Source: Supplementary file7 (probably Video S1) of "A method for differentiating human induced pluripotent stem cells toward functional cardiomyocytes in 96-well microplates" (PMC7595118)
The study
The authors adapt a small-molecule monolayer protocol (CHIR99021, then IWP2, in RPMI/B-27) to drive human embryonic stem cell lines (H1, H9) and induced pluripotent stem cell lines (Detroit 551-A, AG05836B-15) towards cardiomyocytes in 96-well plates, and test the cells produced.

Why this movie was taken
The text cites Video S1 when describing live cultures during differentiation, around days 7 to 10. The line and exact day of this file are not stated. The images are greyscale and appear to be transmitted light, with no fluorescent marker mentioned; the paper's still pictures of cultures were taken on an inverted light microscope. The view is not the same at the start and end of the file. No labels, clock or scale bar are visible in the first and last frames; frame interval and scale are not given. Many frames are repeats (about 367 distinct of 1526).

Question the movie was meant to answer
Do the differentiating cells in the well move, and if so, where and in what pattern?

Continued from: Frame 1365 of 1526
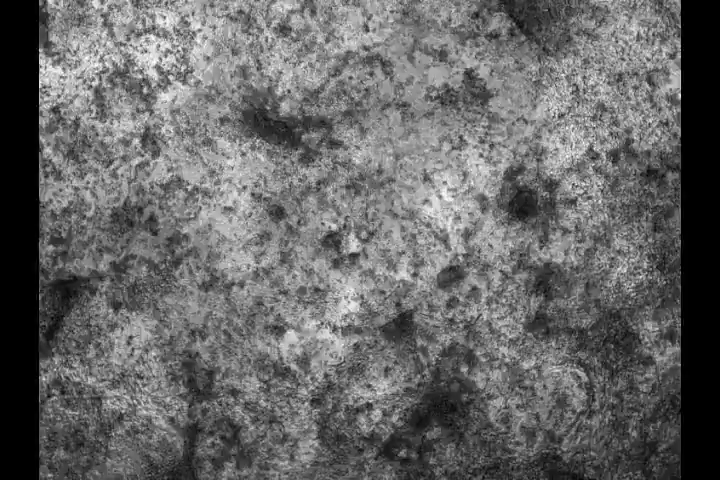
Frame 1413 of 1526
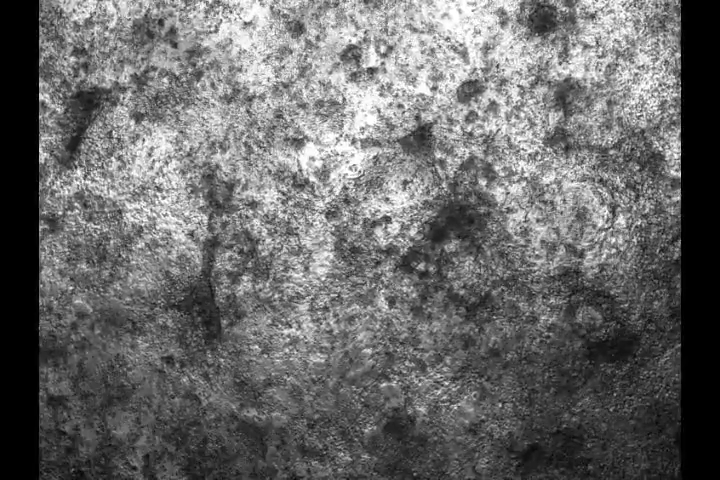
The tissue is still beating as the view travels across the same sheet and settles. Between frames 1365 and 1381 the round-cored mound, the triangular mound and the broad thickening move together by nearly the same distance, which is the view. From frame 1384 to 1413 they move separately: the long, narrow cord is pulled around frames 1393 and 1408 by roughly half a percent of the field's width and returns between, the triangular mound and the broad thickening follow with smaller swings, and the nested arcs shift on their own timing. This short window holds little more than one cycle, so it adds to the evidence of contraction without fixing a rate.

Farther along, the cord widens at one end, and the triangular mound tapers into thin strands, one running toward the broad thickening. Piled-up cells may be pulling on the layer between them, aligning cells or wrinkling the sheet, both through steady tension and with each beat. The curved creases prove to be nested arcs around a pale patch, which could be wrinkles around a raised dome or a spread colony's border. The dim, rippled tissue beyond probably lies partly in wall shadow.

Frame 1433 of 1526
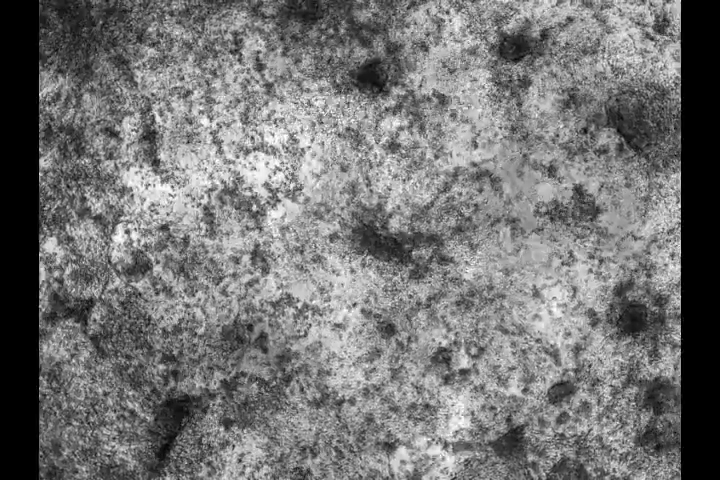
The differentiating tissue is relaxing from a beat as this interval ends. Up to about frame 1426 the view travels back over the same sheet, carrying the wedge-shaped clump, the triangular mound and the round-cored mound together with almost unchanged spacing. Once it settles, the dark, compact mound, its neighbour toward the edge of the field, the elongated mound and the round-cored mound are all caught displaced around frame 1430. By frame 1433 they have moved back in different directions, by up to about 1% of the field's width, while the small ragged clump and the wedge-shaped clump stay put.

Neighbouring mounds moving in different directions beside fixed landmarks cannot be plate motion or a change of exposure. Coupled cardiomyocytes letting go, with the stretched, attached layer drawing the mounds back, would do this, as in the beats seen earlier in this well. One relaxation alone gives no rate.

The smooth patches around the small ragged clump persist as the glare eases, so cells may be thinner or absent there, although compression could still erase faint detail.

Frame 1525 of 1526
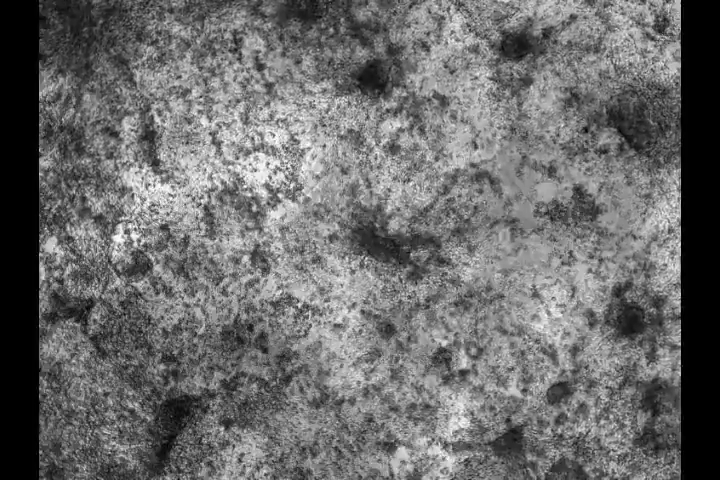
The tissue beats rhythmically to the end, about every 20 frames. The dark, compact mound is pulled toward the elongated mound around frames 1451, 1468, 1493 and 1510, by about 1% of the field's width, and springs back slightly past its resting place each time. The elongated and round-cored mounds swing as far, at similar moments but in other directions, while the small ragged clump between them stays fixed. That fixed point rules out plate motion. It may be held firmly, or be pulled equally from several sides.

Contraction also travels. The wedge-shaped clump moves first, around frames 1442, 1459, 1483 and 1505, and the elongated and compact mounds follow several frames later, so shortening crosses most of the field within one cycle. Nearly the whole layer takes part, very probably as cardiomyocytes coupled through gap junctions, though the mounds may be partly dragged. Comparable waves of motion have been seen in sheets of stem-cell-derived cardiomyocytes [PMC5715012].

The arc of darker grain beside the smooth patch becomes clearer but keeps its form, so it is probably a stable ridge or border. The file gives no real time, so the rate in beats per minute stays unknown.

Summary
In this protocol, CHIR99021 raises Wnt/β-catenin signalling to push pluripotent cells towards mesoderm, then IWP2 blocks Wnt secretion to favour cardiac fate. In other cultures, the resulting cardiomyocytes couple through gap junctions, and calcium-driven actomyosin shortening pulls on the attached sheet.

Here the cells formed crowded, attached layers with thicker ridges, cords and mounds, probably where cells piled up under tension. The view toured what are probably five wells, crossing walls around frames 1–22, 349, 607–616, 895–898 and 1231. In every well the tissue moved locally and sprang back, over and over, while landmarks in the same field stayed still. This is beating, very probably by cardiomyocytes, though no marker confirms it. Large shared displacements, such as 345, 1089 and 1365, were the view moving. Real times are unknown.

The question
Yes, the cells move, and mostly as travelling waves. Beats came about every 29 frames in the first well (97–337), 20 in the second (415–601), 20 in the third (697–889), 21–22 in the fourth (970–1222) and 21 at the end of the fifth (1429–1525). At 1312–1363 the spacing was uneven. Peak movements were about 0.5–1.5% of the field's width.

In the first well only about a quarter of the field deformed clearly, beside the long curved ridge. Elsewhere roughly 70–90% did, in even layers as well as around cords and mounds. Shortening swept across: toward the cords and rounded clumps in the second well, from the paired mounds outward in the third, and from the wedge-shaped clump toward the compact mound in the fifth. In the fourth it was less orderly. Mounds may contract or be dragged; the movie cannot say which.

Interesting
1. A wave takes most of a beat cycle, or a whole one, to cross a field only about a third of a well wide (508–601, 697–889). I am confident of the delay, not its cause. In published stem-cell-derived sheets the pulse ran at about 5 cm/s, and circulating waves could be induced [PMC5509676]. Conduction here may be very slow, or the wave may circle outside the view; uneven mechanical pull may also distort the timing [PMC9299844]. Voltage or calcium imaging of whole wells would separate these.

2. The first well beats less often and over less of the field than the others, if playback speed is constant. Fewer cardiomyocytes, a different line or day, or a different pacemaker site could explain it. Recording wells of known line and day at a known frame rate, then staining for cardiac troponin T, would test this.

3. Cords or ridges and isolated mounds coexist within one well (477–505, 985–1101), and the even layer between them beats too. I am confident of the coexistence, not its cause. Troponin T with vimentin and cleaved caspase-3, matched to motion maps, would show which structures are cardiac, stromal or dying.

